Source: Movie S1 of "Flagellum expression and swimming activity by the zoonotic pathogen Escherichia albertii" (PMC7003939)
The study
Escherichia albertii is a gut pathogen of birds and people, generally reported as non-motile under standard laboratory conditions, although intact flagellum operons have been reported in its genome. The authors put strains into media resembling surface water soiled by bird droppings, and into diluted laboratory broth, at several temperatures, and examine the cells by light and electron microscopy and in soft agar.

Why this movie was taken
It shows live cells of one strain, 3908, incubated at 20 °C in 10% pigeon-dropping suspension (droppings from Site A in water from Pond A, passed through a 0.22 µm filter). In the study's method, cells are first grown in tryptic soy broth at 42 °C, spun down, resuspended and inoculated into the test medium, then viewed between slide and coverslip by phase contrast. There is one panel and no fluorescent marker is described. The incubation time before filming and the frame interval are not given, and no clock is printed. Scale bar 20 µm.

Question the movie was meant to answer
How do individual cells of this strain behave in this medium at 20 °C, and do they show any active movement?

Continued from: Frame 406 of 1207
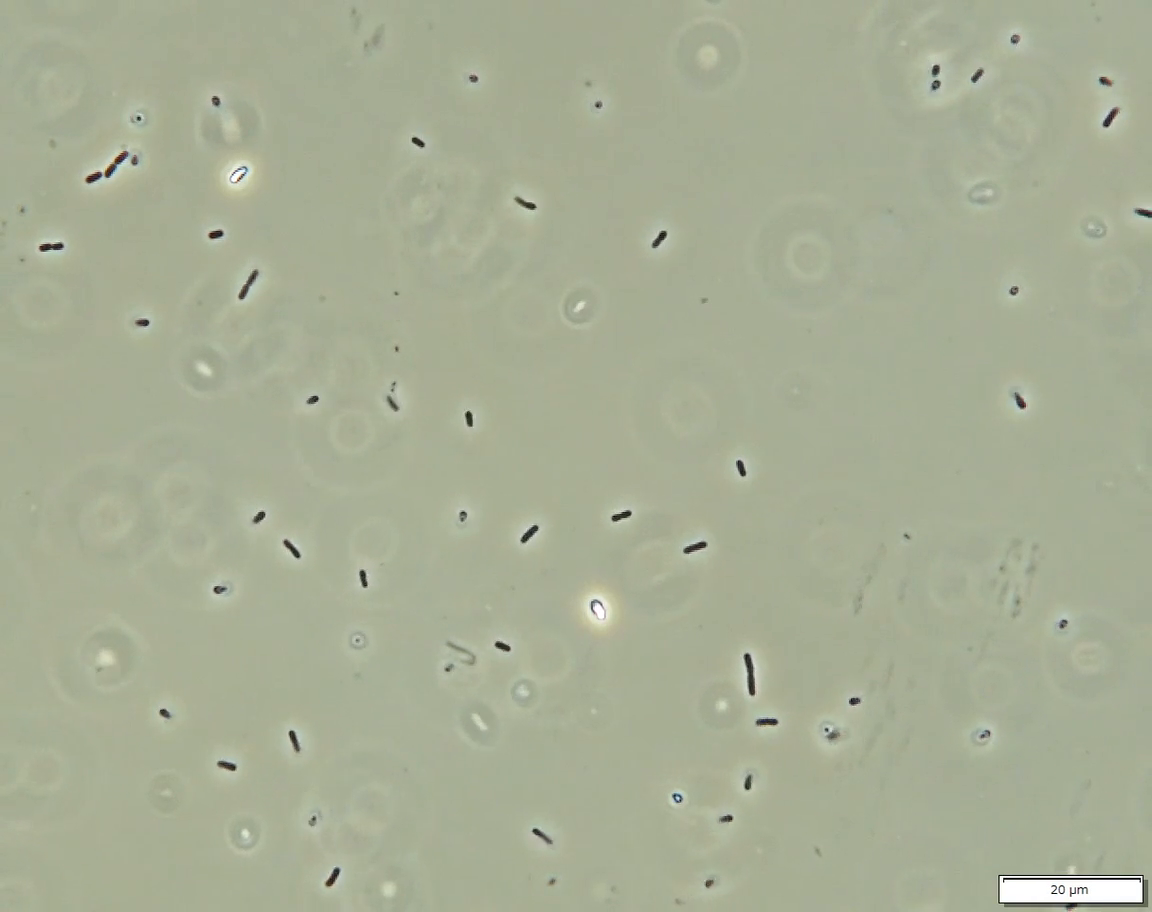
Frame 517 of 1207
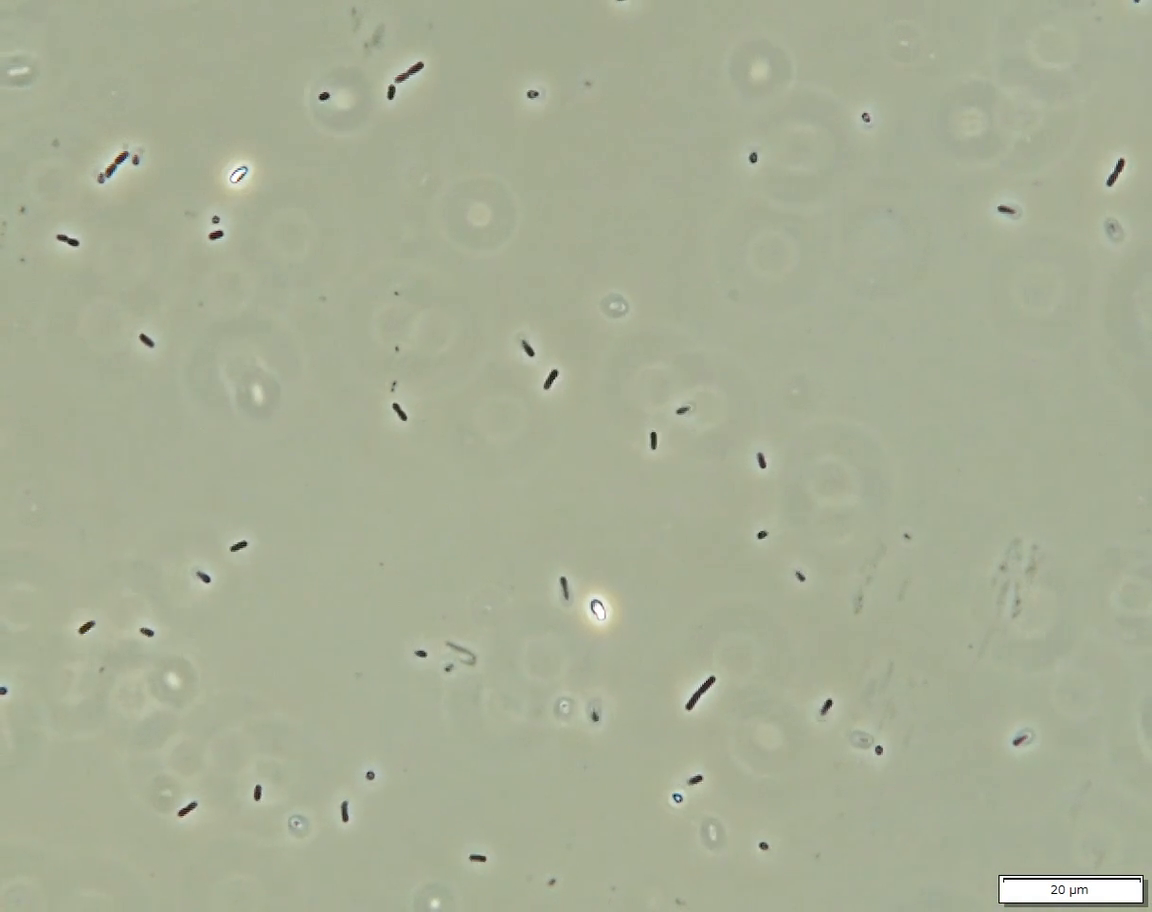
The joined pair of strain 3908 cells keeps up a coordinated run, so motility coexists with incomplete separation. It travels about 39 µm up past the upper-left bright body and then rightward, curving clockwise like the single rods and showing no clear tumble. Its flagella probably deliver one net thrust to both halves, although the movie cannot show whether both cells contribute. Another joined pair near the left edge only rocks and shifts 2–3 µm, so being joined does not by itself decide whether cells swim.

The 5–6 µm rod now turns clockwise through roughly 225°, covering about 17 µm around an arc of 4–5 µm radius in nearly even steps. Steady torque fits this better than the intermittent thrust I suggested earlier. Its body stays angled into the turn, so either tight surface swimming or rotation about a flagellum snagged on the glass remains possible.

The third rod makes a little more than one clockwise turn beside the unmoved original pair and ends nearly end-on. One pole is held, and its one-way rotation again points to a motor.

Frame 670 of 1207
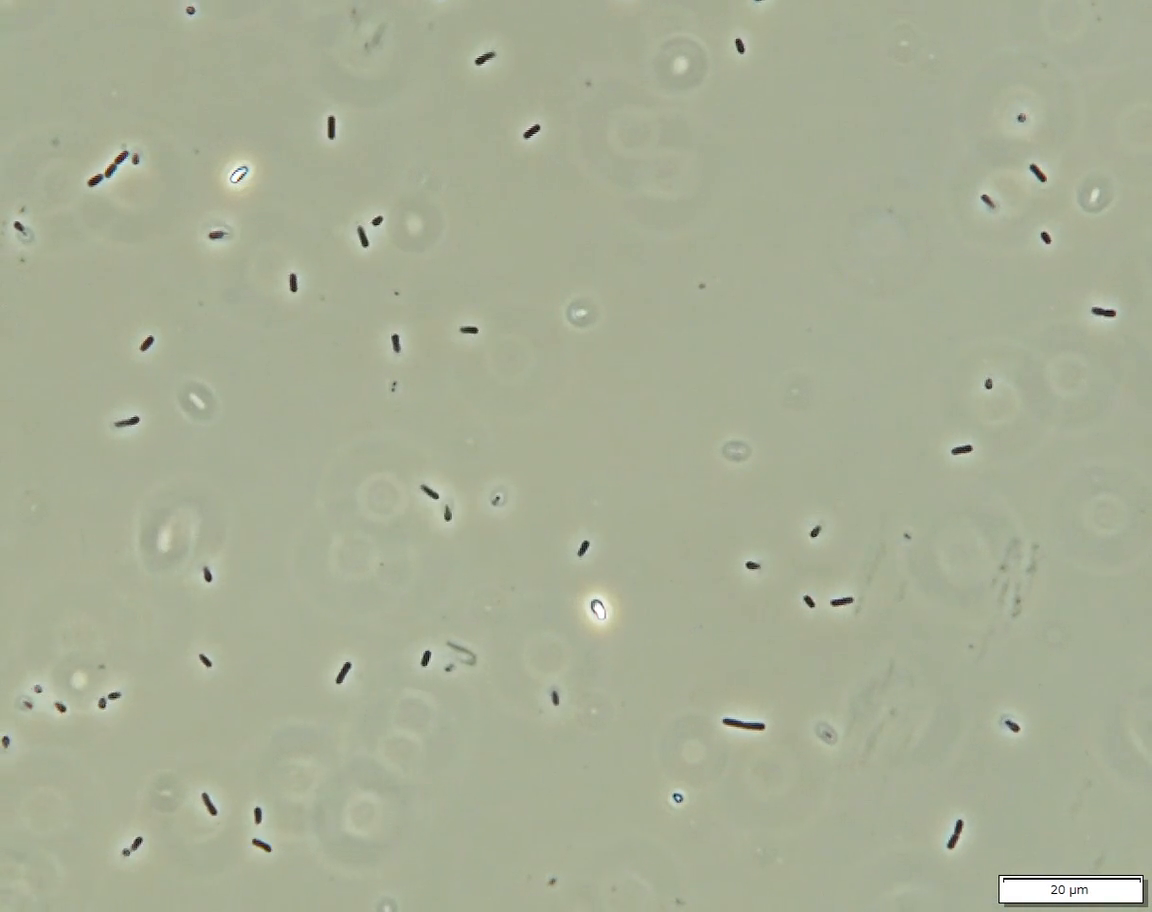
Strain 3908's joined cells can sustain long, near-steady runs. A constricted pair about 4 µm long starts near the field's right edge and swims roughly 95 µm downward as one unit, at a fairly even pace. It makes only gentle bends in both directions and no clear tumble. Its flagella therefore probably work as one propulsive system despite incomplete separation, and its weak curvature suggests that it is less constrained by nearby glass than the clockwise swimmers. Close by, a short rod shows the opposite extreme: it completes just over one full clockwise circle, about 117 µm at a radius near 16 µm.

The 5–6 µm rod turns another 235° or so clockwise around an arc of about 4 µm radius. Midway it nearly stalls, then recovers. The pair keeps its pace through that stall, so repeated frames cannot explain it; my earlier "steady torque" was too simple. Neither pole stays fixed, which argues against a pole glued to glass. Yet the centre of its circle shifts by only about 1 µm, as expected if a snagged flagellum anchors it.

The third rod makes about one and a half more clockwise turns beside the unmoved original pair, with one pole held.

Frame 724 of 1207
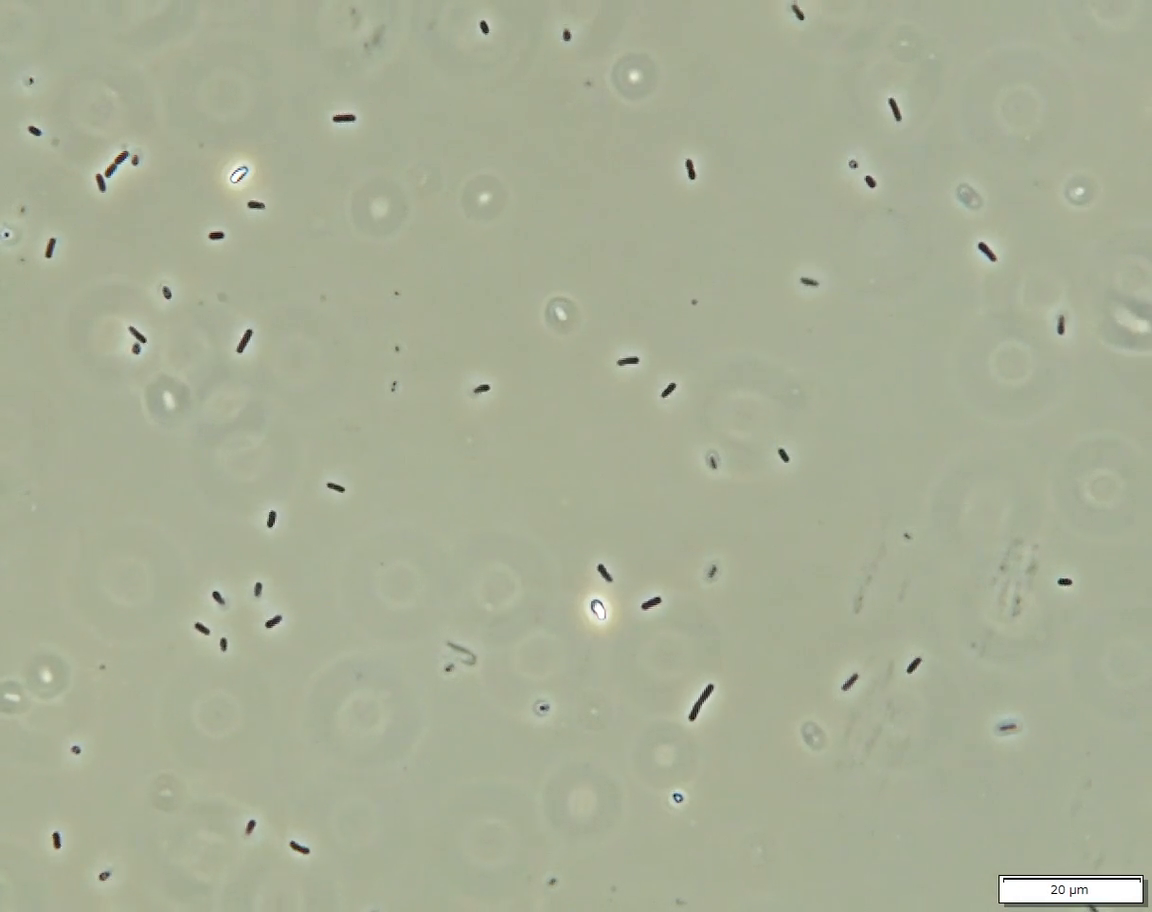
Strain 3908 cells come close together without aggregating, because each is following its own run. In the lower left, four swimmers end within an area of about 10 µm that also holds a rod turning on the spot, all on different headings and not touching. One reached it from about 42 µm away, running downward and bending roughly 35° clockwise, as expected near glass. Attraction is not needed to explain the grouping, and it is unlikely if strain 3908 shares the absence of chemotaxis genes reported for E. albertii (PMC7048735).

Another rod runs almost straight for about 44 µm to reach the central bright body, probably freer of the surface, while one of the clustered swimmers covers only about 16 µm in the same interval, curving clockwise by roughly 60°. Neither shows a clear tumble, so thrust or drag differs between cells.

The 5–6 µm rod turns another 110° or so clockwise over about 7 µm, without the earlier stall, so its propulsion has recovered. The joined pair keeps its pace until it leaves the field. The third rod rotates clockwise by more than half a turn beside the unmoved original pair, still held at one pole.

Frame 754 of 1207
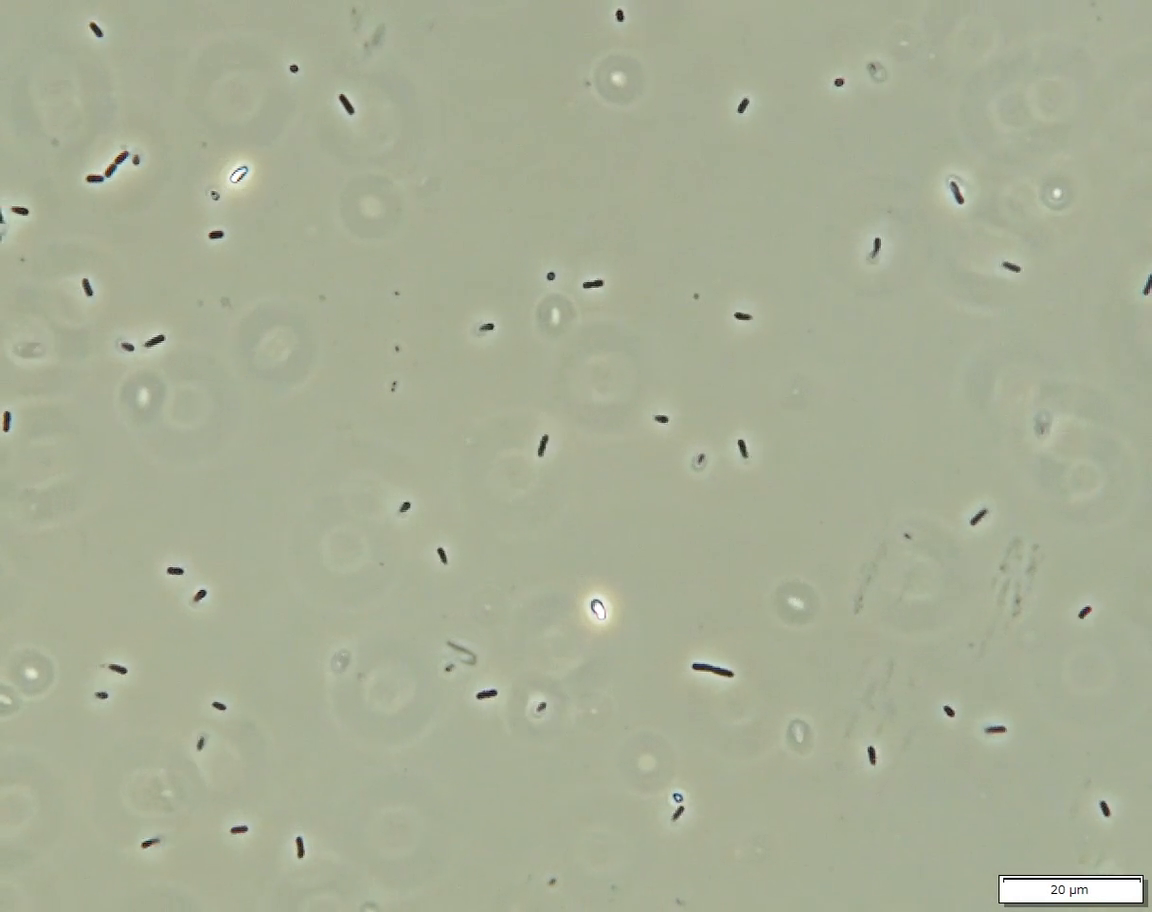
The loose group of strain 3908 cells breaks up, supporting the reading that it was a chance crossing of separate runs, with no aggregation. Its lower rods move out leftward and downward, while the upper rod only turns and shifts about 3 µm, as it did before the others arrived, so nearby cells still differ in motion.

Contact need not hold a swimmer. Beside the central bright body, one rod brushes past and continues about 26 µm down and left, while another swims upward about 20 µm, bending clockwise. Below the upper-left bright body, a rod arrives and stops for several moments just above one that has been fixed there throughout, then shifts about 3 µm and foreshortens, probably after brief adhesion.

The 5–6 µm rod turns a further 75° or so clockwise over about 5 µm, its arc still tight; a faint mid-body waist hints that it may be an unseparated pair. The third rod swings roughly 100° clockwise about its end nearest the unmoved original pair. With every step in the same direction, one-pole attachment and motor torque explain this better than thermal wobble.

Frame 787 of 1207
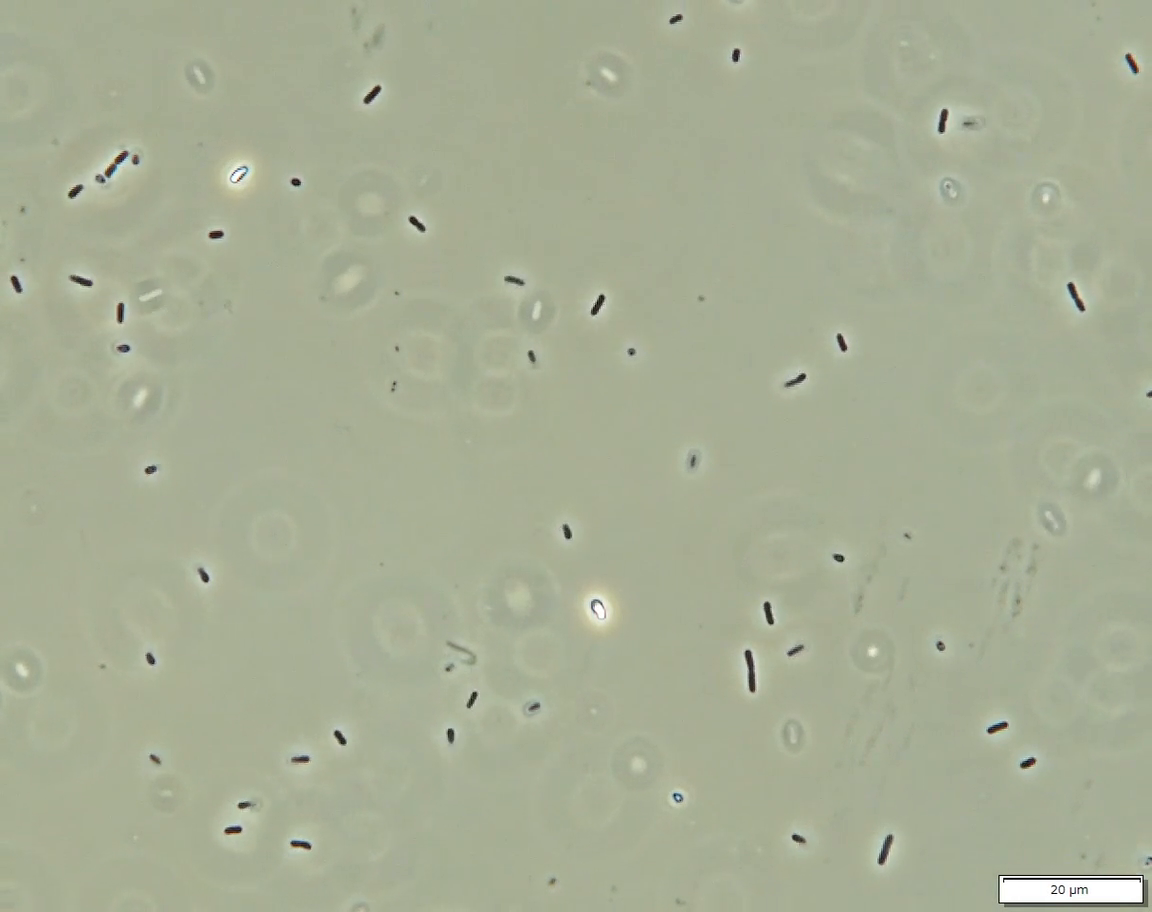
Strain 3908's longest rod (5–6 µm) now turns more than it travels, so its thrust is poorly converted into forward motion. It rotates about 70° clockwise as its centre creeps 5 µm in even steps, its body held some 30–65° across its path, with its upper end sweeping roughly 8 µm and its lower about 4 µm. Swimming along the body axis would not do this; off-axis thrust or a flagellum snagged near the slower end fits better. Nearby cells are unaffected: one rod swims nearly straight past its lower end for about 28 µm, while another descends about 23 µm, bending roughly 40° clockwise.

The rod that paused below the upper-left bright body swims off at once, so its adhesion was brief. The rod beneath it, in the same place and at the same angle since the movie began, does not stir. That one is probably fixed along its side, unlike the third rod, which swivels nearly end-on beside the unmoved original pair. Another swimmer appears to slip past that pair and leave, so contact alone still does not secure a cell.

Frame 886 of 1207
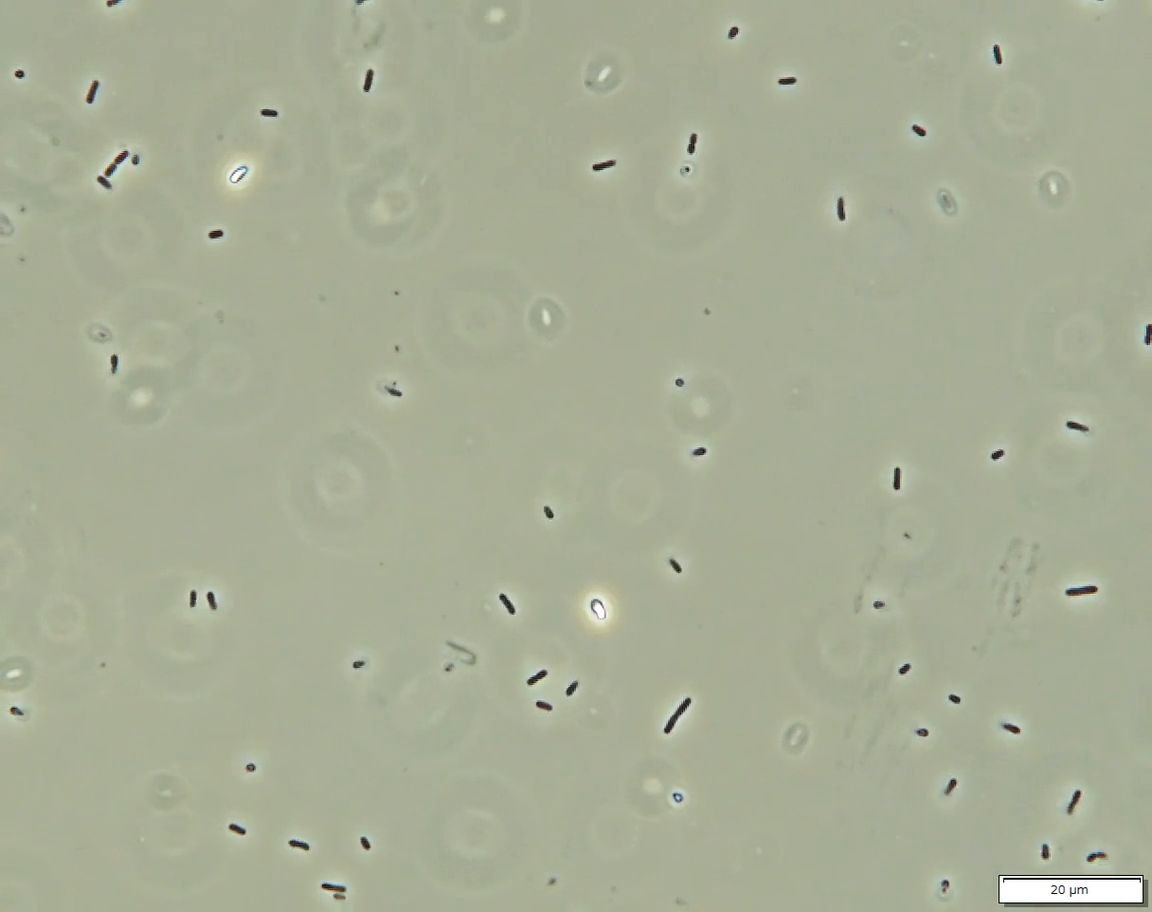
Swimming in strain 3908 continues undiminished, and neighbouring cells now show how differently each turns its thrust into travel. A short rod just above the 5–6 µm rod brushes that rod's upper end without being caught, then runs about 57 µm down, leftward and up, turning clockwise by roughly 145° or more. The long rod turns about 225° the same way but covers only 20 µm, on an arc of 5–6 µm radius. The shared sense of turning again fits rotary flagella near glass.

Length alone does not explain the tight arc: a rod of 4–4.5 µm swims about 48 µm up and right while veering only some 65° clockwise, the wider curve expected of longer cells. The 5–6 µm rod keeps its body angled 40–50° into its path, as through most of its circling. That suggests persistent off-axis thrust, though a dragging flagellum remains possible.

The third rod makes about one more clockwise turn beside the unmoved pair and lies flat again. In the lower left, another rod spins in place through about two clockwise turns. Both are probably tethered cells with working motors, while the side-fixed rod stays put.

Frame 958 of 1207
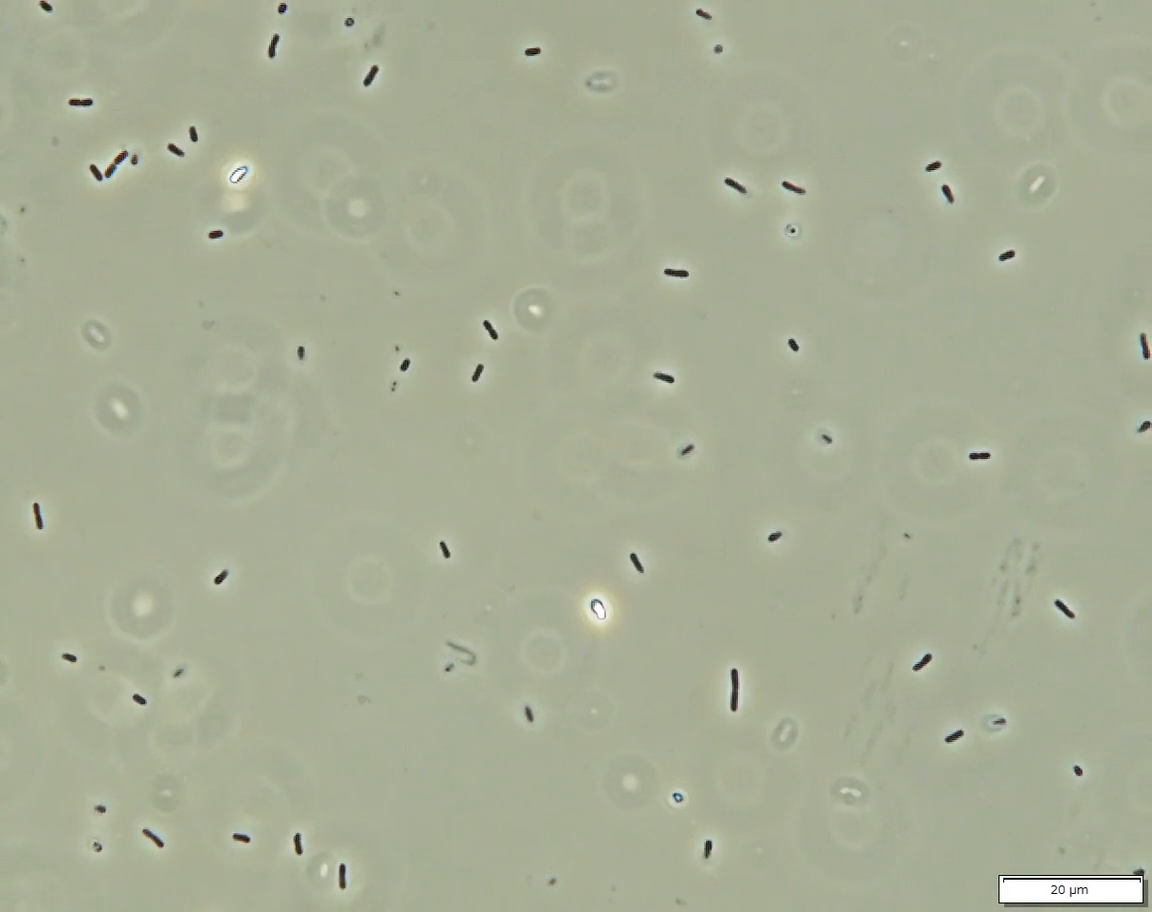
Strain 3908 remains motile, with circling swimmers, a tightly turning long cell and rods that rotate without travelling. One rod starts above the faint streaks and swims about 46 µm down, leftward and then up past the central bright body, bending roughly 100° clockwise at a nearly constant pace without a clear tumble. Its arc, just over 20 µm in radius, again fits a flagellar run beside glass.

The long rod, nearer 6 µm here, turns about 140° clockwise but covers only 12 µm. Its rotation stays nearly even while its travel falls from about 7 µm in the first half to 5 µm in the second. Turning is therefore partly uncoupled from forward motion, consistent with off-axis thrust or a dragging flagellum.

At the lower left, two rods about 8 µm apart stay within 1–2 µm of their places but behave differently. One spins clockwise through about 1.7 turns without a reversal, as a motor turning a tethered cell would; the other rocks both ways with almost no net turn, as thermal wobble of a held cell would. The side-fixed rod remains still.

